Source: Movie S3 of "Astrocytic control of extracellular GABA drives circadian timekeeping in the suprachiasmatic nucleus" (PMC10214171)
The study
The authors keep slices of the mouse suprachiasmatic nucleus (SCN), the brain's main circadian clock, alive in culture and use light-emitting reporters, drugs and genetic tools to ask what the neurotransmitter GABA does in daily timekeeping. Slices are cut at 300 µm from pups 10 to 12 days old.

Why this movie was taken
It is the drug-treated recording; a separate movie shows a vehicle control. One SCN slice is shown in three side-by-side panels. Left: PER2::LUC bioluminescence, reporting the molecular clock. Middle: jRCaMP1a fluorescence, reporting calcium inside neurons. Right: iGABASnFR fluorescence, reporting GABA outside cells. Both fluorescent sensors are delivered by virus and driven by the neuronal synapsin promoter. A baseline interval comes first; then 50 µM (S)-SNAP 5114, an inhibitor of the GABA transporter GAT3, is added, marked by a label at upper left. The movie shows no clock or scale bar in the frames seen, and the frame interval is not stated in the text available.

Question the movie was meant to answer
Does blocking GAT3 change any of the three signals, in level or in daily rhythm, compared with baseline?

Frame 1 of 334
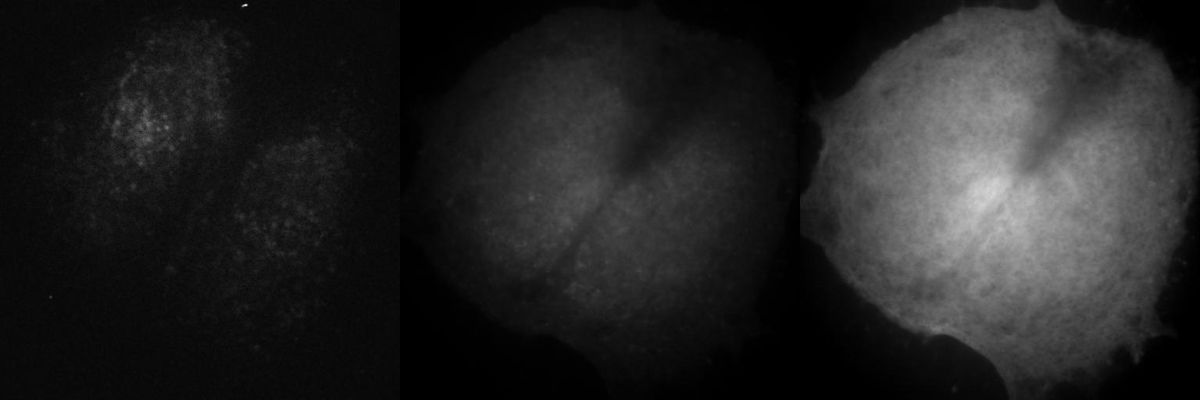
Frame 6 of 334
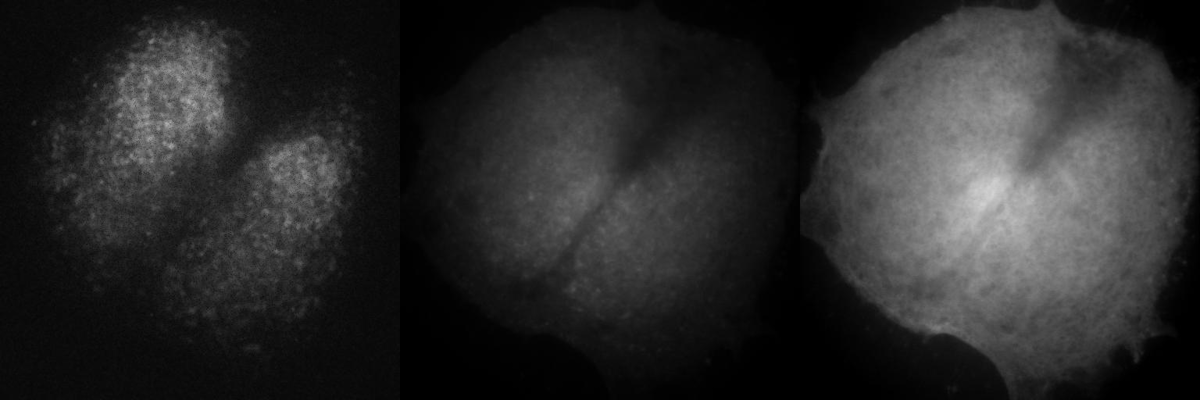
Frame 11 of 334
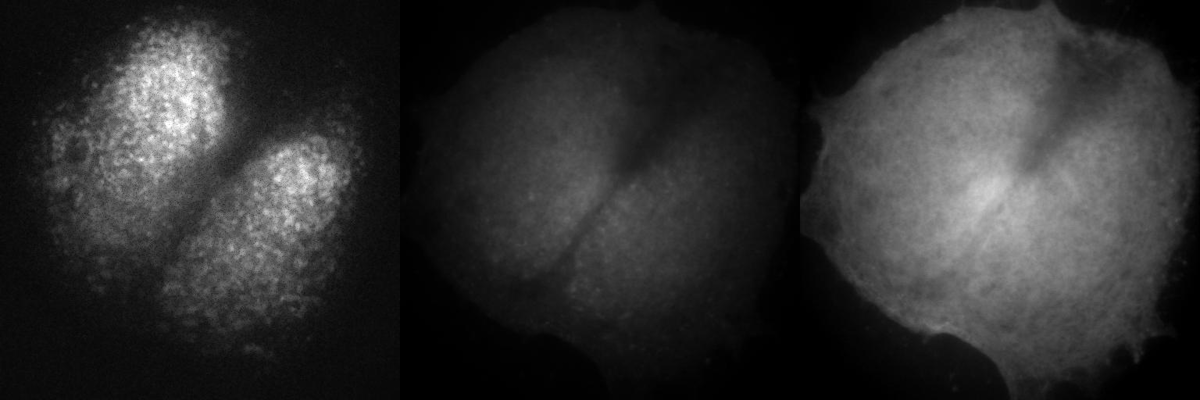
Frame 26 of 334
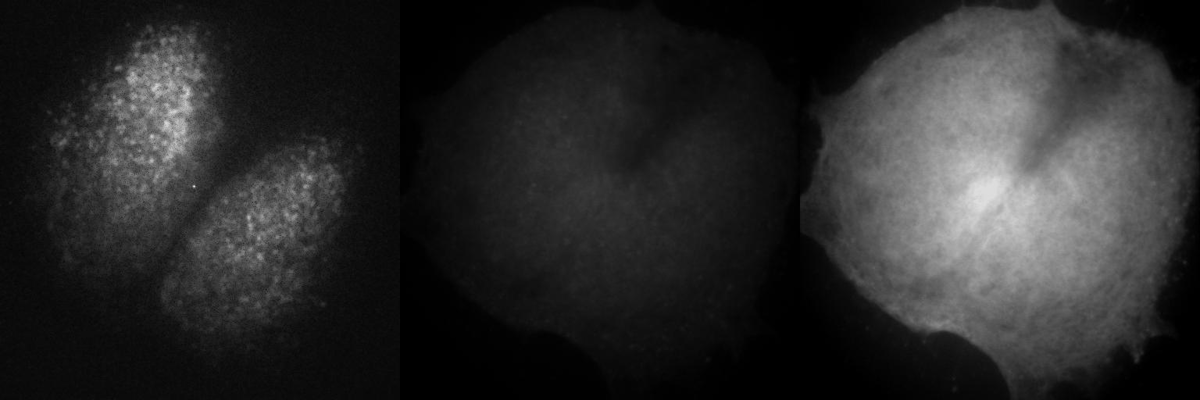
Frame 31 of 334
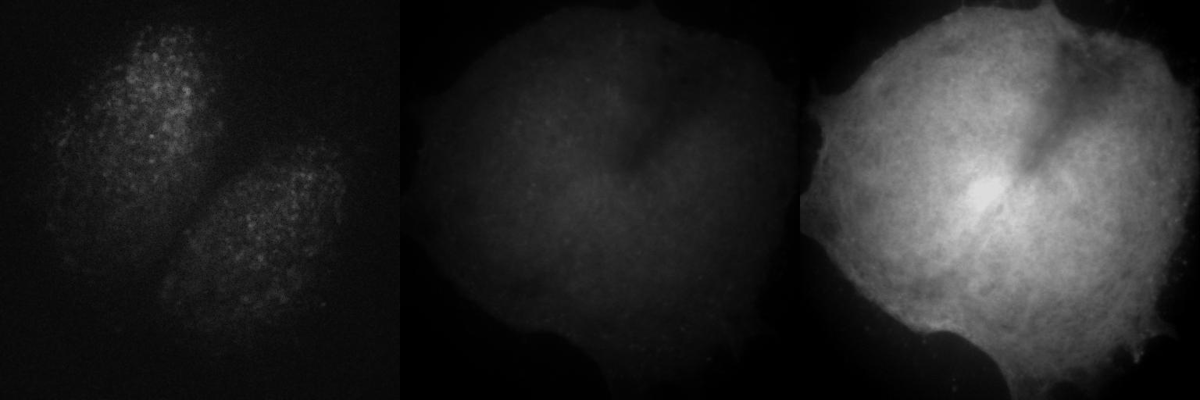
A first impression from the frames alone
Extracellular GABA runs opposite to neuronal calcium: lowest in the active day, high at night. Nearly all SCN neurons make GABA, so activity-driven release would predict high GABA by day. Instead iGABASnFR is lowest at each calcium peak (about frames 55, 104, 151), climbs while calcium is falling, and stays high when the neurons are quiet. Four repeats with recovery in each cycle exclude simple bleaching. This implies that rhythmic clearance or non-synaptic release, possibly astrocytic, sets ambient GABA more than neuronal firing does. The pattern is seen; the mechanism is inference.

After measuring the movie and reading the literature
Brain-clock GABA falls when its neurons are busiest
In a cultured slice of the brain's daily clock, the GABA sensor is dimmest when the GABA-making neurons are most active and brightest when they are quiet, a real pattern that is already the headline result of the source paper.

What cannot be settled here comes first: the movie has no sensor that ignores GABA, no transport assay and no direct GABA measurement, so cause is untested in it. The pattern itself is plain.

The suprachiasmatic nucleus keeps daily time with neurons that nearly all make GABA and fire by day, so GABA outside cells might be expected to rise with firing. The opposite is seen at 4 of 4 calcium peaks, in both nuclei, and in 543 of 543 blocks of SCN tissue, though scattered light makes blocks dependent. Calcium peaks at frames 7, 54, 101 and 149; the GABA sensor bottoms out at 9, 55, 103 and 151, about an hour behind a mirror image (30-min frames). Bleaching and clipped pixels do not explain it.

The one other movie with calcium, the vehicle slice, agrees, making 2 of 2 slices. The GABA rhythm appears in 3 of 4 other movies, including two without a calcium sensor; the exception is the clockless slice, where only a weak, poorly fitting wave remains.

The first reader's mechanism, clearance or non-synaptic release rather than firing, is only partly supported. Antiphase rules out simple proportionality to firing, nothing more. Support comes from elsewhere: GAT3 transcript is higher by day, GAT3 block raises the trough and not the peak, and a second laboratory finds the rhythm persists under tetanus toxin and implicates astrocytic synthesis. Against clearance alone, a weaker antiphase survives the drug in this slice: amplitude falls from 4.6% to 0.8% but the correlation is still -0.73, and 622 of 661 blocks stay negative. Incomplete block or a second rhythmic process would both explain that; the movie cannot choose. The drug also damps calcium and PER2, so it is not a clean test.

None of this is new. The abstract states the antiphase and its astrocytic explanation; Figure 1 plots the same three signals, with calcium at CT6 and GABA at CT18.5. My estimate is about CT19.5, and a 2024 paper reports CT19.

One reservation remains. I found no non-binding control, and the ligand-free VIP sensor in VIP-null slices shows a small averaged dip near the calcium peak (Fig. 4H, size not given). A minor contribution from pH or background is not excluded. Against it as the main cause, the same promoter and colour report VIP peaking by day. The finding is real, repeats and is the source paper's central claim, so it scores low.

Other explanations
1) Bleaching or focus drift: excluded by 4 of 4 troughs with recovery and a rising baseline; under 1%. 2) Display clipping: unclipped pixels give the same result at baseline and under drug; under 1%. 3) Crosstalk from or absorption by jRCaMP1a: rhythm of similar size in S1 without jRCaMP (5.2%), present in S5; under 2%. 4) Rhythm in sensor expression, extracellular pH or green autofluorescence. For: no non-binding iGABASnFR control found; and in Fig. 4H the green VIP sensor in VIP-null slices, which has no ligand, shows on average a small dip near the calcium peak, and several VIP-null slices keep some rhythmicity (Fig. 4G). That is normalised data, so its size is unknown; the example trace is nearly flat. Against: the same promoter and colour give a day-peaking signal for VIP in wild type, so promoter rhythm or autofluorescence cannot dominate there; a GAT3 blocker removes most of the GABA rhythm; HPLC in rat SCN is cited as night-peaking. As whole cause about 8%. 5) Astrocytic night synthesis from polyamines (PMC11731042): compatible with clearance, contributor about 60%; fits the rhythm left under SNAP, but the movie cannot separate it from incomplete block. 6) Night-time action-potential-independent neuronal release, proposed in the source discussion: weakened by the tetanus-toxin result, about 15%.

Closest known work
Nearest: PMC10214171 (opened), same observation, reporters and explanation; this movie is one of its own recordings. Nothing is left as new. PMC11731042 (passages read): independent laboratory, Syn-GABASnFR peak CT19 against presynaptic calcium CT6; adds spatial uniformity, persistence under tetanus-toxin light chain, and astrocytic MAO-B/ALDH1A1 synthesis; proposes day uptake with night synthesis. It cites Aguilar-Roblero 1993 (rat SCN HPLC, night peak), not opened. PMC5376383 (abstract only): SCN astrocytes suppress neurons at night through glutamate. PMC5309809 (abstract only): astrocyte Bmal1 loss acts through GABA signalling. PMC12999171 (passages read): iGABASnFR1 EC50 about 30 uM, maximal dF/F about 0.6; no SCN data seen.

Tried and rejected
Bleaching, clipping and jRCaMP crosstalk were tested and rejected. Looked for blocks that break the rule: none at baseline in S3 or S2 (0 of 543 and 0 of 464 positive); 39 of 661 not negative under SNAP. GABA phase is nearly uniform while calcium phase varies somewhat, already published in PMC11731042 and possibly flattened by widefield scatter. The idea that SNAP abolishes the rhythm was rejected in this slice: a weak one remains. A search for a daily pH rhythm in the SCN found no direct hit.

